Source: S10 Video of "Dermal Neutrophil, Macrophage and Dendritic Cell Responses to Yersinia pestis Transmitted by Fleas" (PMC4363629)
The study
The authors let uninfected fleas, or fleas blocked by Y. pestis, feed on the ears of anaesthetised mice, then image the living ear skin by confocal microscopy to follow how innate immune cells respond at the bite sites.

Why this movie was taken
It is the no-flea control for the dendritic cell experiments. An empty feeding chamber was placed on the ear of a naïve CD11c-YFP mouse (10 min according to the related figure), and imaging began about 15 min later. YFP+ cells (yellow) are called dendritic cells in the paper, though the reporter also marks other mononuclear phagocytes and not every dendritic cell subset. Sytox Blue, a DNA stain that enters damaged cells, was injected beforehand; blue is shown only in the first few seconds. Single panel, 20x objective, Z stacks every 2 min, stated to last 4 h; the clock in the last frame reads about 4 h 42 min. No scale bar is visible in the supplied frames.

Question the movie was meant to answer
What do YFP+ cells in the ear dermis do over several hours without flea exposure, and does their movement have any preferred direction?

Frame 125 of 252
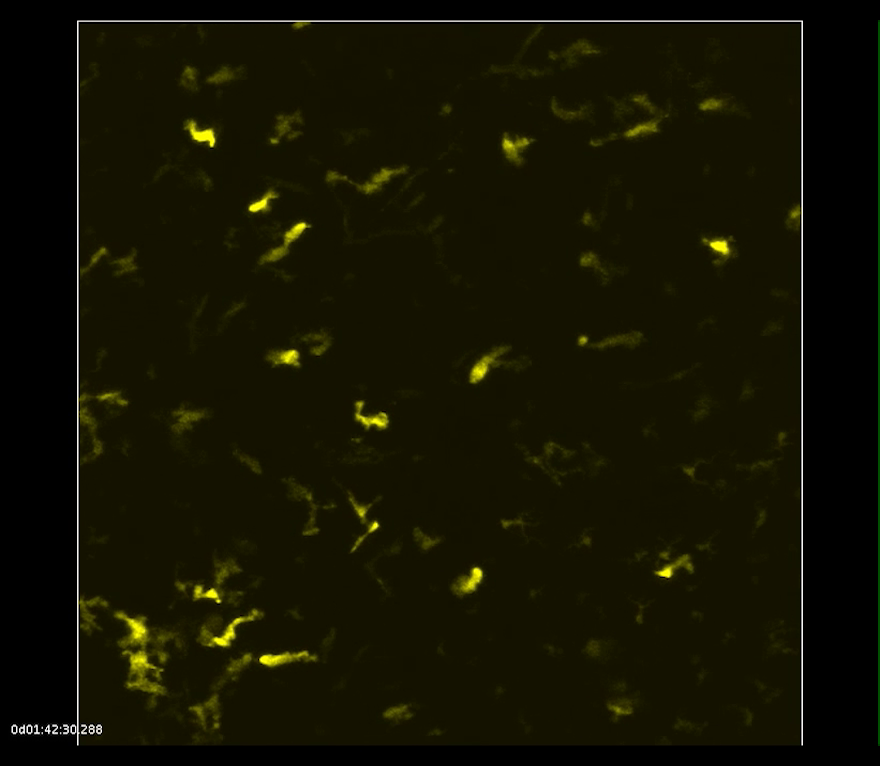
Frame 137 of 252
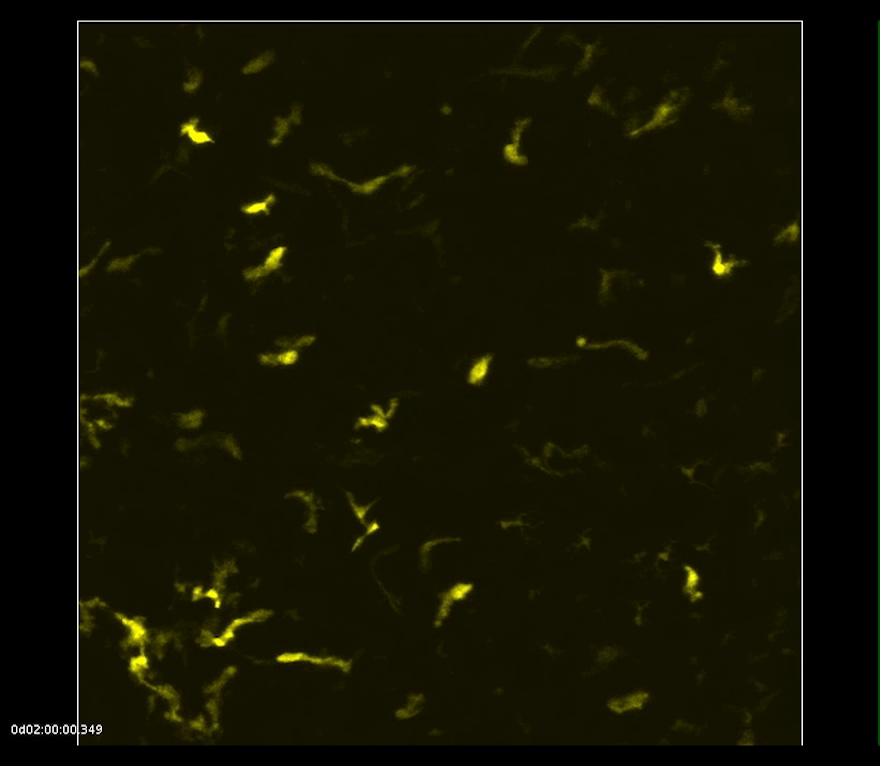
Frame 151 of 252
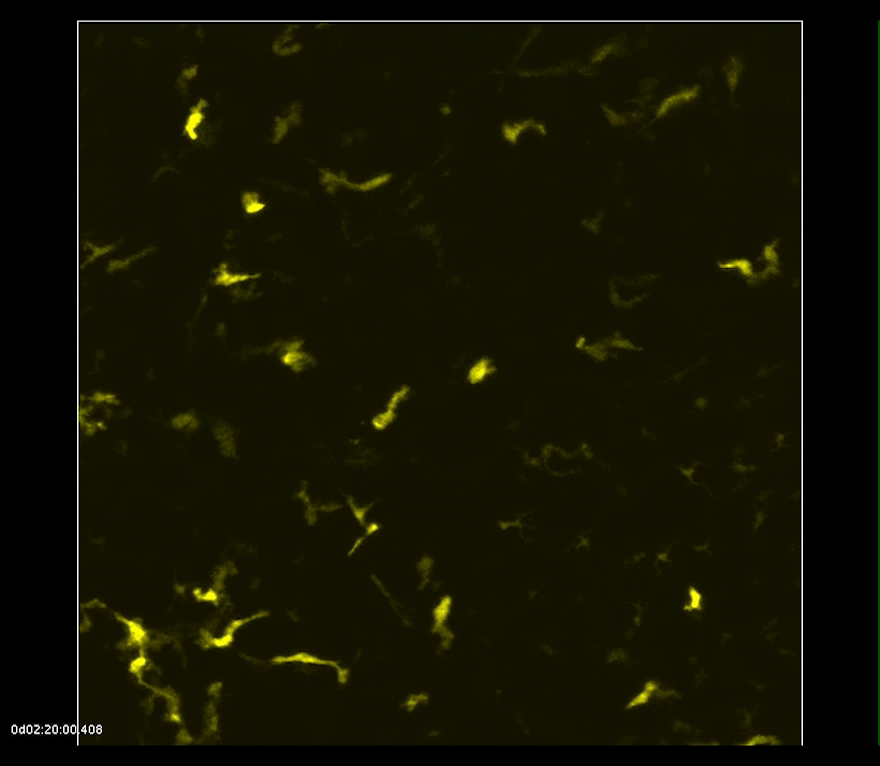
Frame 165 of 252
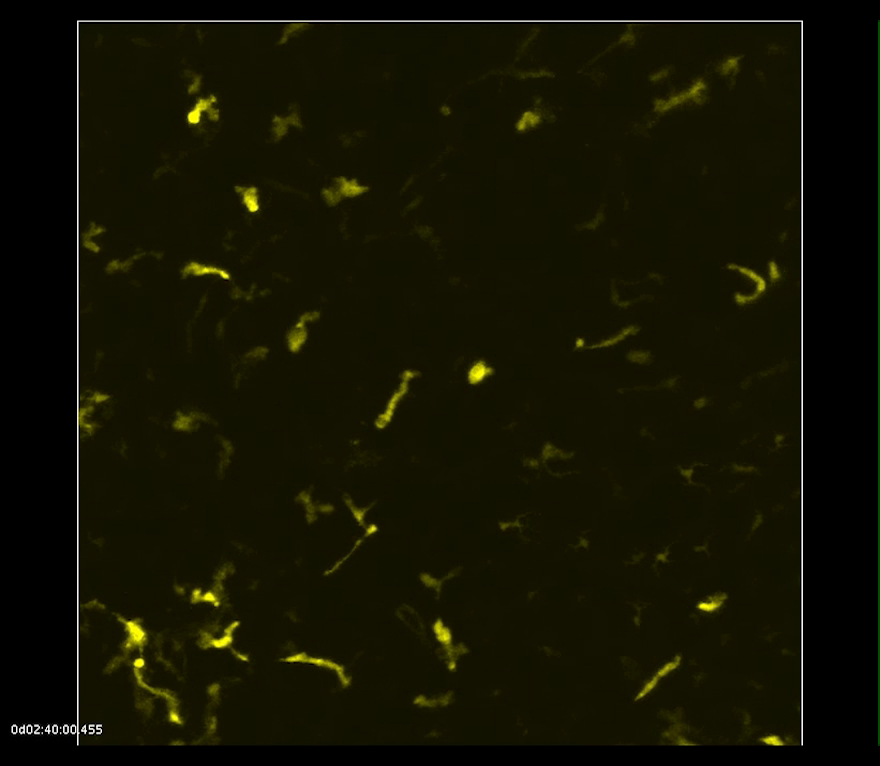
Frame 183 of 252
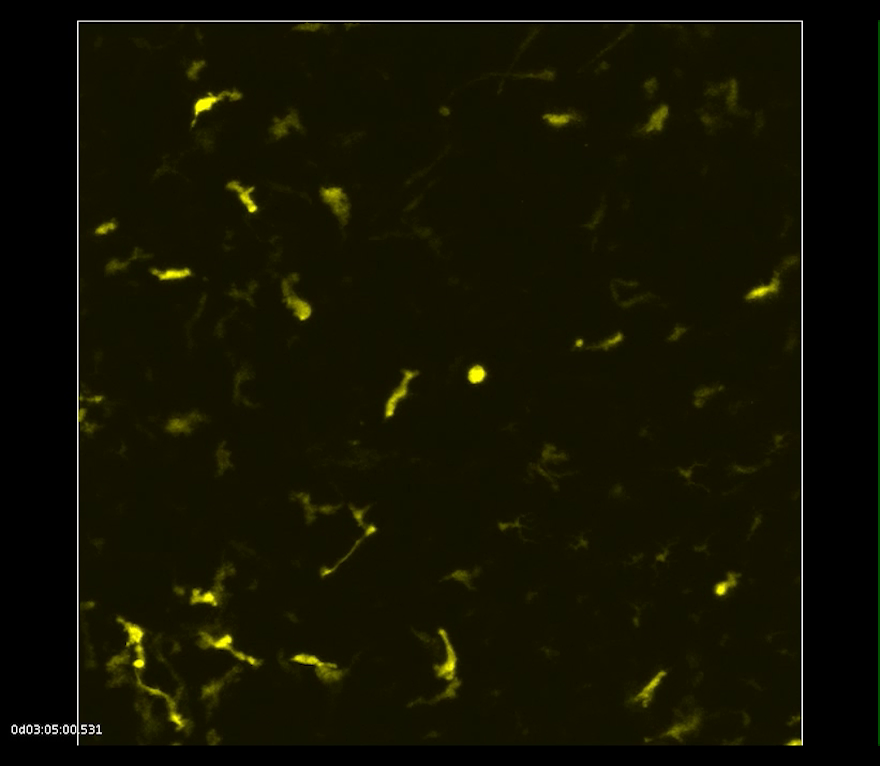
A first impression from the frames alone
A tiny bright spot stays fixed for almost three hours while its cell remodels around it and finally collapses onto it. Seen: the cell condenses one end into a small round spot by about 97 min. The spot keeps nearly the same place until about 270 min, while the rest of the cell swings, bends, branches (about 230 min) and seems at times to be separated by a gap. By 282 min cell and spot have become one compact cell near the spot's position. The notes treat the spot as a tip but do not point out its fixity. Inference: it may be a long-lived adhesion or tether, for example on a fibre, nerve, vessel or captured particle, to which the cell later returns. If so, a dermal phagocyte can wander on a leash. An alternative is an immobile fragment or autofluorescent particle that the cell repeatedly contacts and finally takes up.

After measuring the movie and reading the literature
Skin immune cell keeps one end fixed
In one movie of undisturbed mouse ear skin, a labelled immune cell's signal condensed into a tiny ball holding about a third of its light, which stayed put for over two and a half hours beside a swinging arm and then met the arm again; whether the two stayed joined throughout could not be tested.

What cannot be settled comes first: whether bead and arm stay joined for the whole period needs the original Z stack, and what holds the bead needs labels for collagen, vessels and nerves. At a simple brightness cut the two are disconnected in 17 of 29 printed frames.

What is seen is one clear cell. A YFP+ cell, expected to crawl with its rear in tow or sit still and move its processes, first crawls in from the left. At 75-85 min it is folded into a V, and within about five minutes the brighter arm contracts into a round bead. Nothing was there earlier, and the summed signal hardly changes over that step, though it had risen as the object entered and fallen by about a fifth just before. The bead is therefore not an old particle; it came from this cell or from another lying against it.

From 95 to 252 min the bead, corrected for tissue drift, never strays more than 1.24 pixels, about a micrometre, like a motionless sphere nearby. Meanwhile the arm reaches 37 to 67 pixels away, bends, branches and swings. The bead keeps about 30 percent of the light except when another cell passes. Then the arm shortens, the bead stretches, the two meet, and a new process points the other way. The first reader's observation is confirmed, for nearer two hours and forty minutes.

Two looser relatives lie in the same field. A cluster cell condenses to a compact spot with a long arm, and the spot later spreads back into it. A V-shaped cell keeps a compact node while one arm lengthens and another is absorbed. Their fixity is measured less well: up to 2.5 and 1.6 pixels, near display saturation, and the node's early movement was not drift-corrected. None of three other CD11c-YFP movies showed a clear case, though they are more crowded.

One cell with an anchored rear or body lobe is the likeliest reading, about 65 percent. A detached fragment or a second small rounded cell remain real rivals. Adhesion is inferred.

The paper calls naive-ear movement random, and its Fig 6 appears to draw displacement through this cell. The nearest opened paper already describes crawling dermal DCs with uropod-like tails, and stationary ones with long retractable processes. What is left is the long-fixed bead in unexposed skin: a new case, in one movie, of a known kind of behaviour.

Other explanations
1. Detached fragment left in place and later touched or re-engulfed (about 18%). For: round, steady share of light, bridge faint or unresolved from 165 to 252 min. Against: bridge clear in the first 15 min or so (frames 123-131); the cluster cell's spot spreads back into its arm; fragments in S11 and S12 look like clusters of several small pieces.
2. A separate small cell overlapping the arm's cell and rounding up (about 14%). For: two unequal arms at 75-85 min; signal rose to 26k as the object entered; rounding cells occur in this field and in S9. Against: one cell is seen arriving from the left; bead and arm meet and become one compact object at the end.
3. Pre-existing autofluorescent particle (about 2%). Against: empty site for 45 min. An unlabelled particle inside the bead is not excluded.
4. Drift, display or codec artefact (about 1%). Against: drift measured and removed; bead unsaturated.
Compatible with any of these and untested: anaesthesia or laser stress favouring rounding or poor rear release.

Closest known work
Nearest: PMC2583051 (opened, passages). Same reporter and ear dermis: steady-state dermal DCs crawl with a leading lamellipodium and trailing uropod-like structure; after a danger signal they stop and send out and retract processes up to 50 um. What is left as new: a small bead fixed for about 2 h 40 min with a long moving arm in unexposed skin, in one clear cell.
PMC12456409 (opened, passages): galectin-9-depleted DCs fail to retract the uropod; same rear failure, but a knock-down in collagen.
PMC4848558 (opened, passages): Rho-inhibited monocytes keep very long tails on 2D surfaces, not in loose collagen; drug, in vitro.
PMC4961461 (opened, passages): mostly sessile perivascular dermal macrophages with moving protrusions; but CD11c-negative, protruding into vessels.
PMC10431918, PMC13694715 (not opened; abstracts): uropod detachment in leukocytes leaving vessels.

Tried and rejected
Pre-existing particle: rejected by the empty site. Stage drift: removed by local and whole-field registration. Automated search for fixed compact spots in four movies: many hits were saturated bodies, small static star-shaped cells or overlay graphics, so its counts are not used; candidates were judged by eye. Bead fits at frames 245-251 jump to the arriving arm and are not used. Gap test: inconclusive, because blur could bridge a real gap or projection hide a thin link. First difference script ran out of memory.

